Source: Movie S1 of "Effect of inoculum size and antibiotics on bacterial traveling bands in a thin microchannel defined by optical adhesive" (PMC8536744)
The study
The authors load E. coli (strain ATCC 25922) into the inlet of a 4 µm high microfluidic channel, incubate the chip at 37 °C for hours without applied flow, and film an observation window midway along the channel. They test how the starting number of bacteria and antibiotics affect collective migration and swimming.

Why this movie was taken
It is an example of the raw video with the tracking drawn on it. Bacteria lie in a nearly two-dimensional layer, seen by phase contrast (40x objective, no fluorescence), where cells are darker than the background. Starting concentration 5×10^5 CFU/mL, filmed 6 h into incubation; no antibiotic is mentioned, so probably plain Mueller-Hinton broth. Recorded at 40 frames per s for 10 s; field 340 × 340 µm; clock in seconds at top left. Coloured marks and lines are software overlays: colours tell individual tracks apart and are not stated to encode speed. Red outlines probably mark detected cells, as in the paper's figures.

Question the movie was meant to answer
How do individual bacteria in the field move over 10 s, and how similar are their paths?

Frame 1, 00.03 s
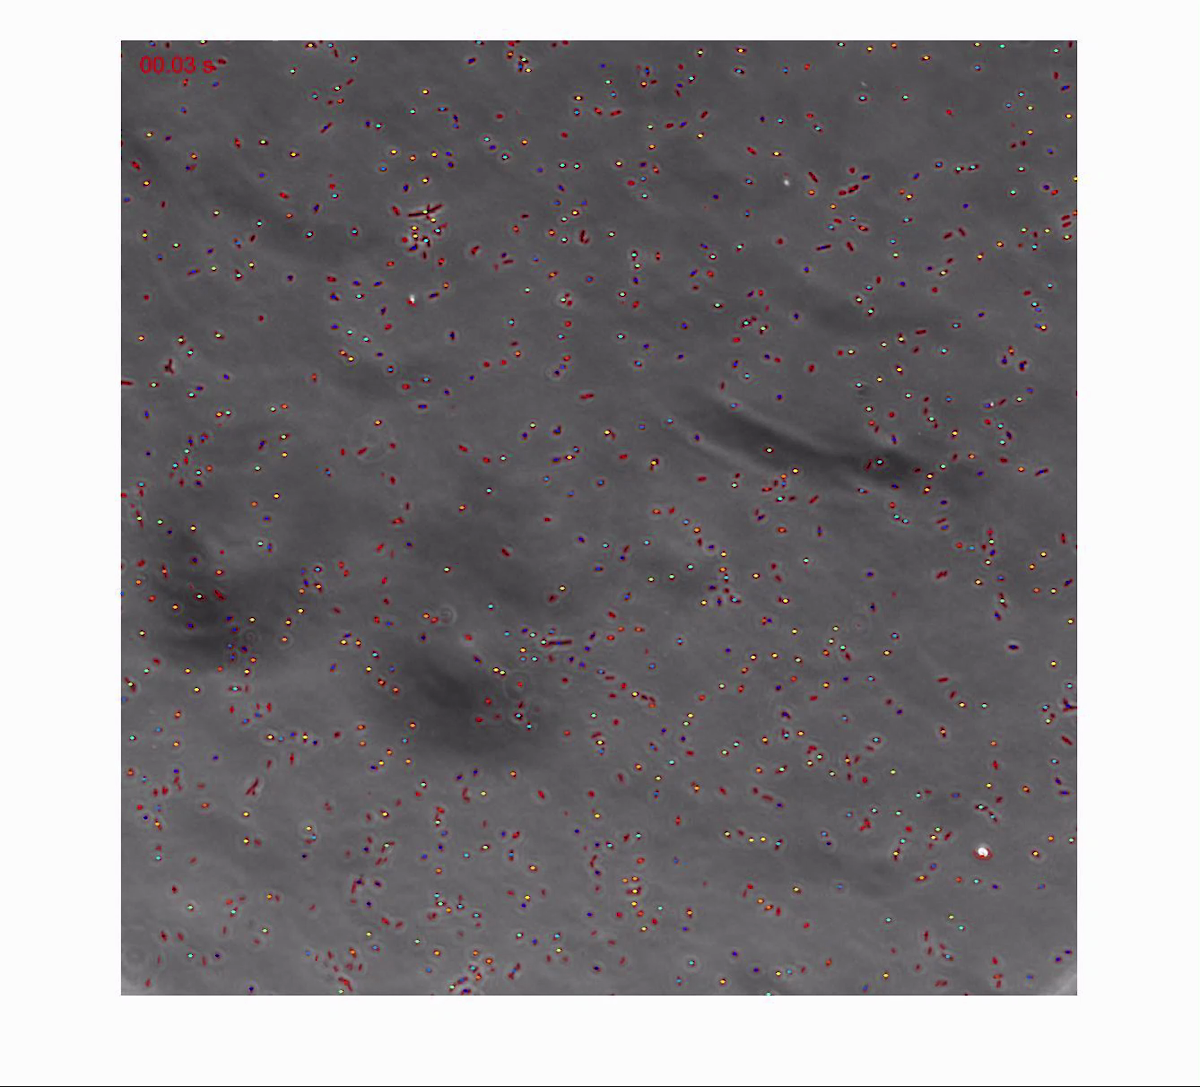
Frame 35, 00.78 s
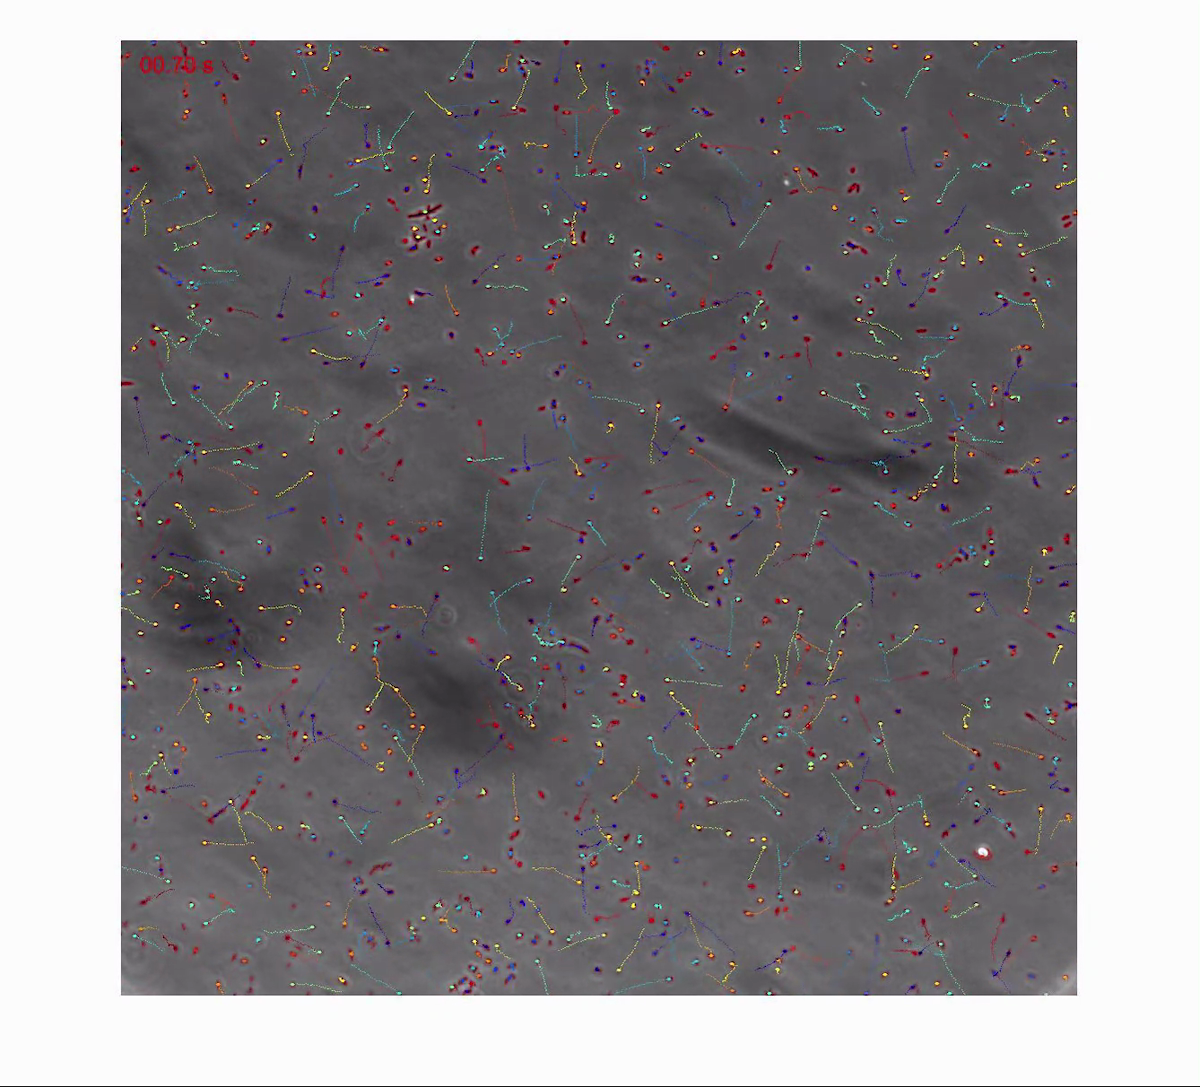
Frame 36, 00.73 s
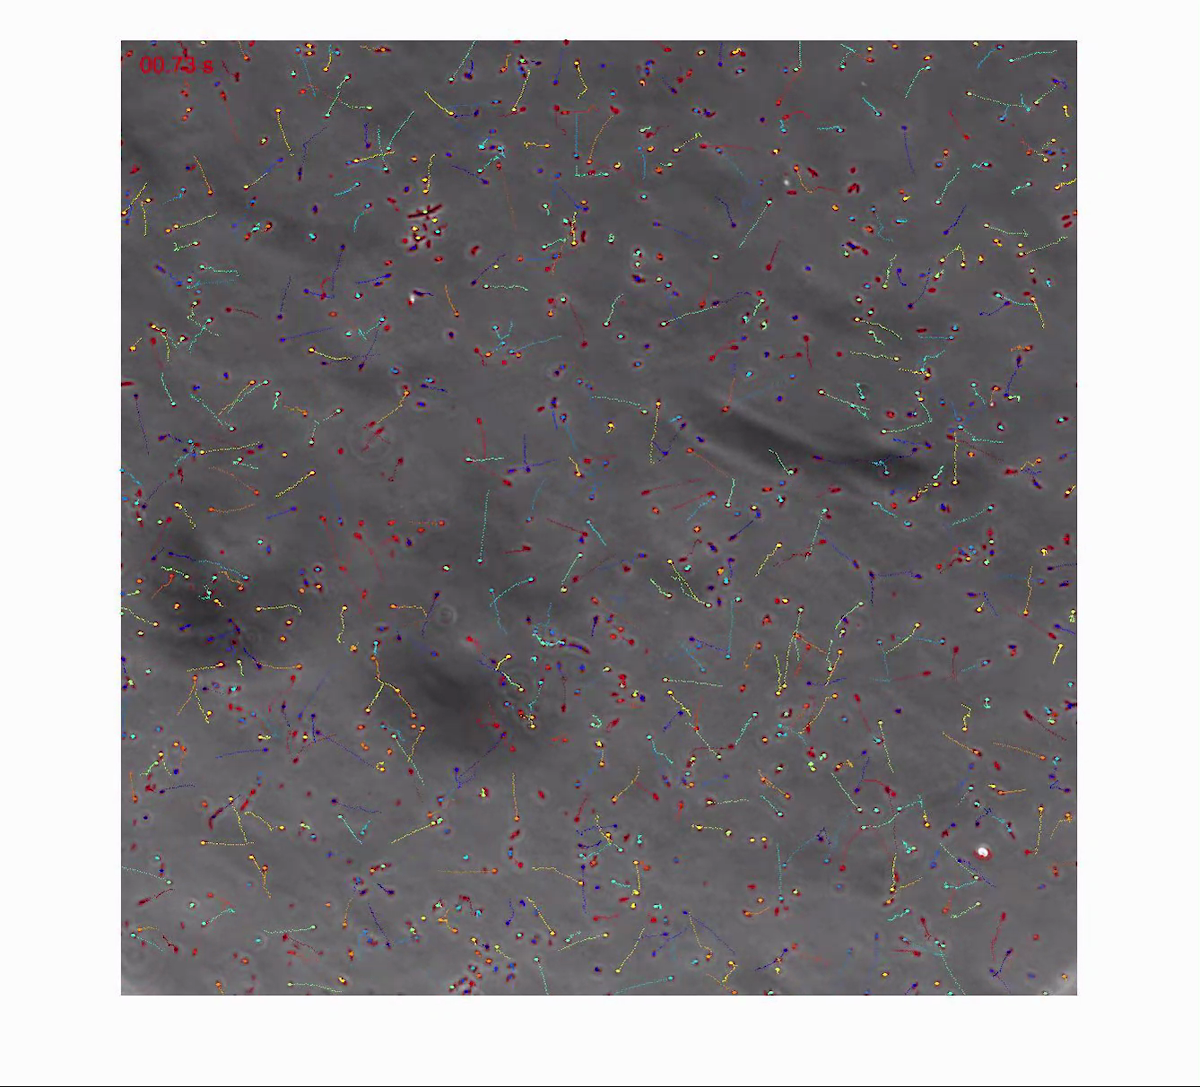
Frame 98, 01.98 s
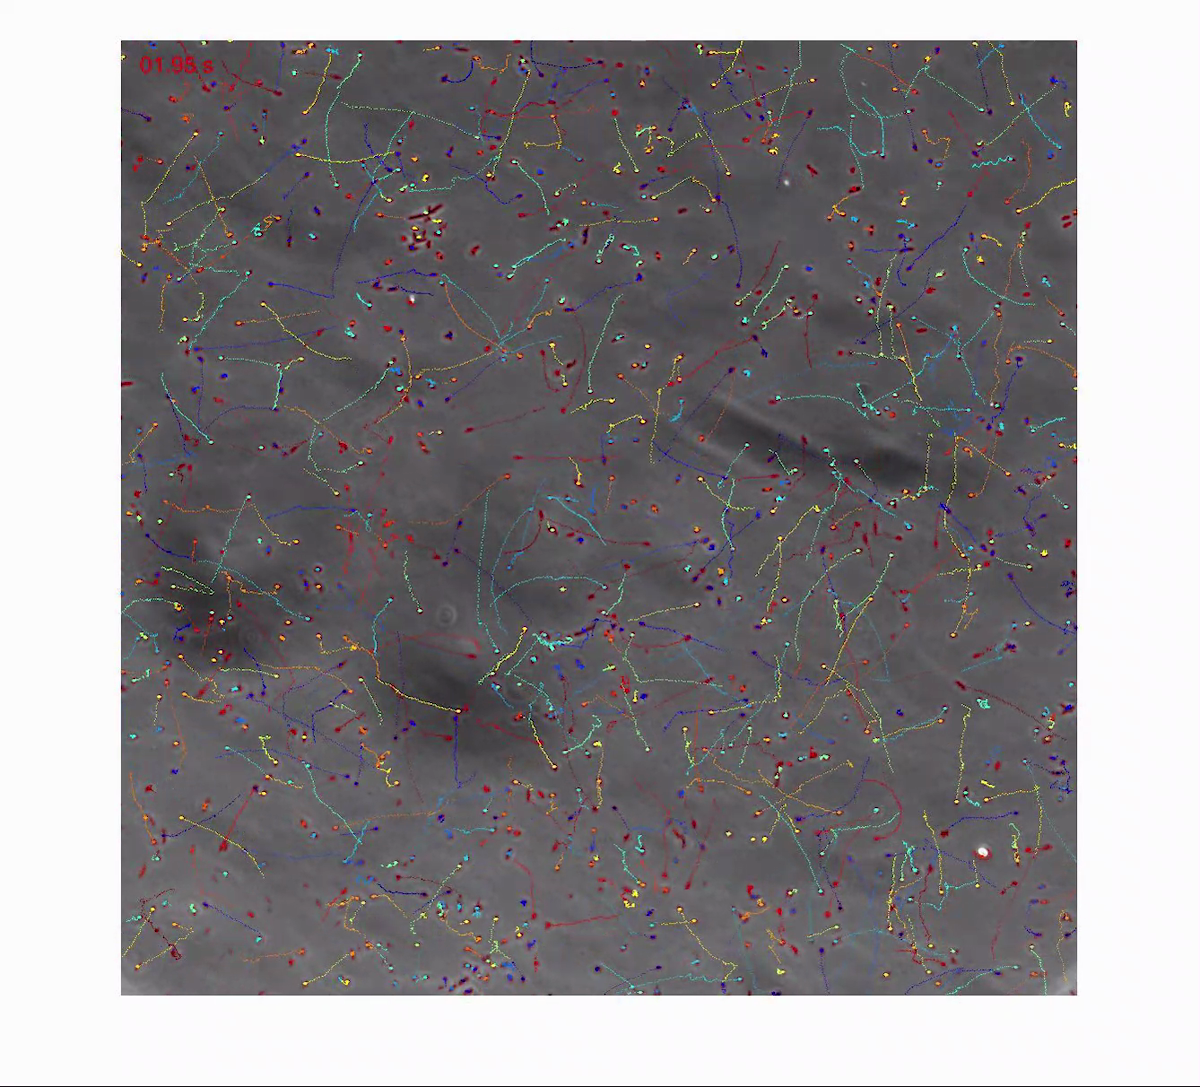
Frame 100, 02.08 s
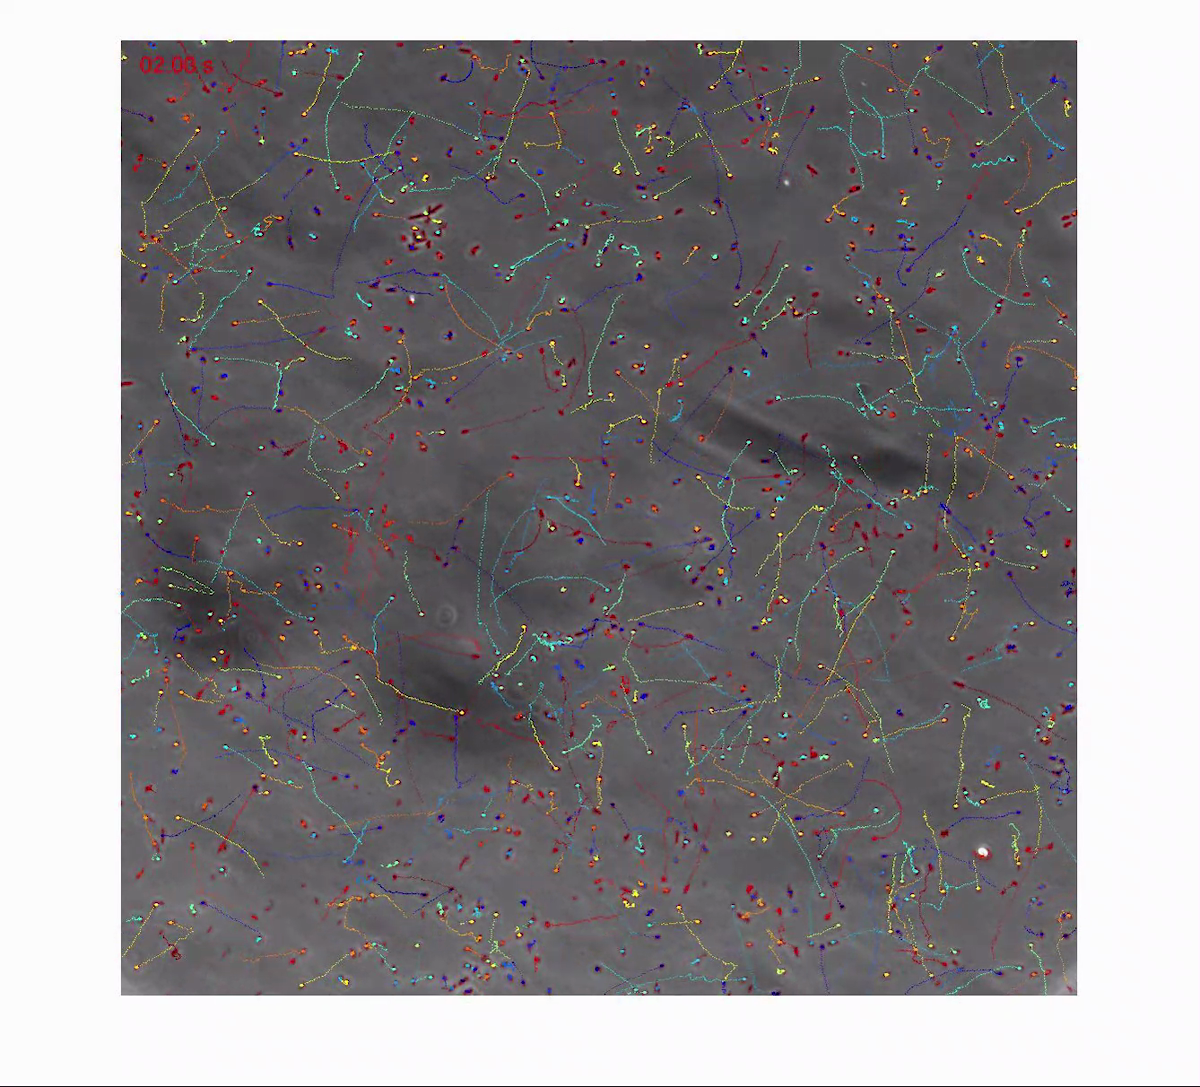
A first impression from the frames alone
Slow rotor swept sideways around a wide fixed circle. Earlier notes report this cell moving clockwise for almost two laps of a 12 µm circle, about 5 s per lap, with its body along the radius and no drift or reversal. The late contact sheets still show the ring at the same place. A cell circling beside a wall under its own bundle should point along its path, so a tether is more likely. But the centroid orbits about 6 µm from the centre, more than a body length. A stuck flagellum would therefore have to be long and fairly stiff, and 0.2 Hz is far slower than tethered E. coli usually spin in other work. A long filament dragging on a wall, or an unseen link to debris, could explain both features. The absence of reversal over 10 s would also be notable for a normally switching motor. The tether itself is not visible.

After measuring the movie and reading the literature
Bacterium carried sideways around a fixed circle
One E. coli cell in one movie was carried sideways, with its body lying close to the radius, almost twice around a fixed circle 12 micrometres wide in 10 seconds, as if held at the centre by something too thin to see.

Tests that could not be done come first: no filament stain, no second movie, no motor mutant, and my check on body rolling did not finish. What follows is one cell in one movie; its motion is seen, its cause is not.

A swimming E. coli cell normally points where it is going, including when a wall bends its path into a circle. One cell near the top of this field does not. It goes round a circle 12 µm wide with its body close to the radius, so that it is carried sideways.

After removing repeated frames, the cell makes 1.93 clockwise turns on screen in 10 s at 0.19 Hz, with radius 6.0 µm and speed 7.3 µm/s. The fitted centre moves by about 0.1 µm between halves, and there is no sustained reversal. On the first lap the body is within 30° of the radius in 92% of frames; over both laps, where other tracks interfere, in 80%. Fast, clearly elongated cells give the opposite answer: 80% of measurements lie within 30° of travel. Slower cells, moving at 4-10 µm/s, are less orderly, and the leading-half measure itself leans toward 'across' in them (42% against 29%). So a momentary sideways pose is not special; holding it round a closed circle is. Other cells cross the ring without being swept round.

The first reader's conclusion that the cell is held is well supported, although nothing is visible at the centre. The remark that 0.2 Hz is strangely slow is weaker: on a 6 µm arm, drag alone would make one motor slow by my rough estimate. What remains unusual is the geometry. In the classical assay the cell turns over a short stub; here its inner end is nearly 5 µm from the pivot. A long filament in line with the body and held near its far end would fit, with the counter-spinning body rolling sideways beside a wall. A thread of other material with flagella pushing sideways also fits. A 19 Hz flicker of body angle may be pixel-grid beating and is not counted.

The paper does not mention this cell in the text read, nor show it in the figures viewed; Figs 1, 2, 5, 6, 8 and the supplementary images were not seen. Flagellum-held spinning is long known. The nearest result is sideways torque from a radial E. coli in a microdisc. I found no wide sideways orbit in open literature, in a limited search.

This is a real single-cell curiosity, probably an accidental attachment. Ten seconds without reversal says little about motor switching.

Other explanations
1) Free cell circling beside a wall under its bundle: expects body along the path. Against: body mostly radial while fast cells are tangential. For: constant radius, one sense; and slow controls are often not aligned with travel, so the contrast is less sharp at 7 µm/s. About 5%.

2) Link of other material (debris, fimbria, DNA or polymer thread) with flagella pushing sideways: fits radius and centre; a floppy thread also needs outward tension. Not excluded. About 25%, included in the 85%.

3) Classical tether with a stub at the centre: against, as the whole body lies several µm from the centre. About 2%, included in the 60%.

4) Swirl in the fluid: against, since neighbours cross the ring without being carried round. About 1%.

5) Tracking artefact or two cells sharing a track: against, as one dark body is visible at each of about 30 sampled times and the angle advances continuously; other cells cross and leave. The tracker was seeded from those same views. About 2%.

6) Unanchored cell and filament rolling opposite ways as a torque dipole about an interior point: fits radial body and sideways motion, but a free pivot should wander; the centre moved about 0.1 µm. About 7%.

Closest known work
Nearest: PMC13086583 (passages read). E. coli body and flagella counter-rotate as a torque dipole, and a cell placed radially in a disc chamber turns the disc clockwise near glass. Same: radial cell, sideways torque near a wall. Differs: cell sits inside a fabricated disc. Left as new: a lone cell doing a similar thing around a fixed point, if the mechanism is right.

PMC6759568 (passages read): Pseudomonas with flagella fixed to glass spin, 10-13% of attached cells. Same: flagellum-held rotor without antibody. Differs: species; pole-attached spinning; no wide sideways orbit in passages read.

PMC4817248 (passages read): P. aeruginosa tethered by flagella, both senses, intervals about 1.2-1.4 s; spinning below 0.5 per s was scored as a pause. Differs: species, switching.

PMC9100566 (passages read): review; a stub or hook held by antibody makes the E. coli body spin both ways. Differs in geometry.

PMC8755817 (passages read): near-surface E. coli swim in long circles and attach transiently. Differs: free, path-following circles.

PMC5951861, PMC5259725: opened for filament length; no directly usable value found.

Ten searches gave no wide sideways orbit; they cover only titles and abstracts of open papers.

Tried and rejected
First automatic tracker: jumped to a crossing cell at about 8.2 s; replaced by the seeded tracker.

Object at the ring centre: nothing above background.

Body wobble as evidence of roll: near 19 Hz in two lap-1 windows, 67% and 84% of power above 6 Hz lying above 17 Hz, against 97th percentiles of 30-46% in controls. Against: found after the fact; near the 20 Hz limit; alternation amplitude only at the 90th percentile of still cells and overall jitter ordinary; the cell moves about 0.5 decoded pixel per frame, so pixel-grid beating could cause it. The synthetic test crashed after 1 condition (no drawn track; 23%, so beating alone did not reproduce it there), and the matched-speed controls never ran. Not rerun: one call remained and was kept for hand-in. The wobble is not used as evidence.

Second rotor near (570,668): rejected as several track pieces.

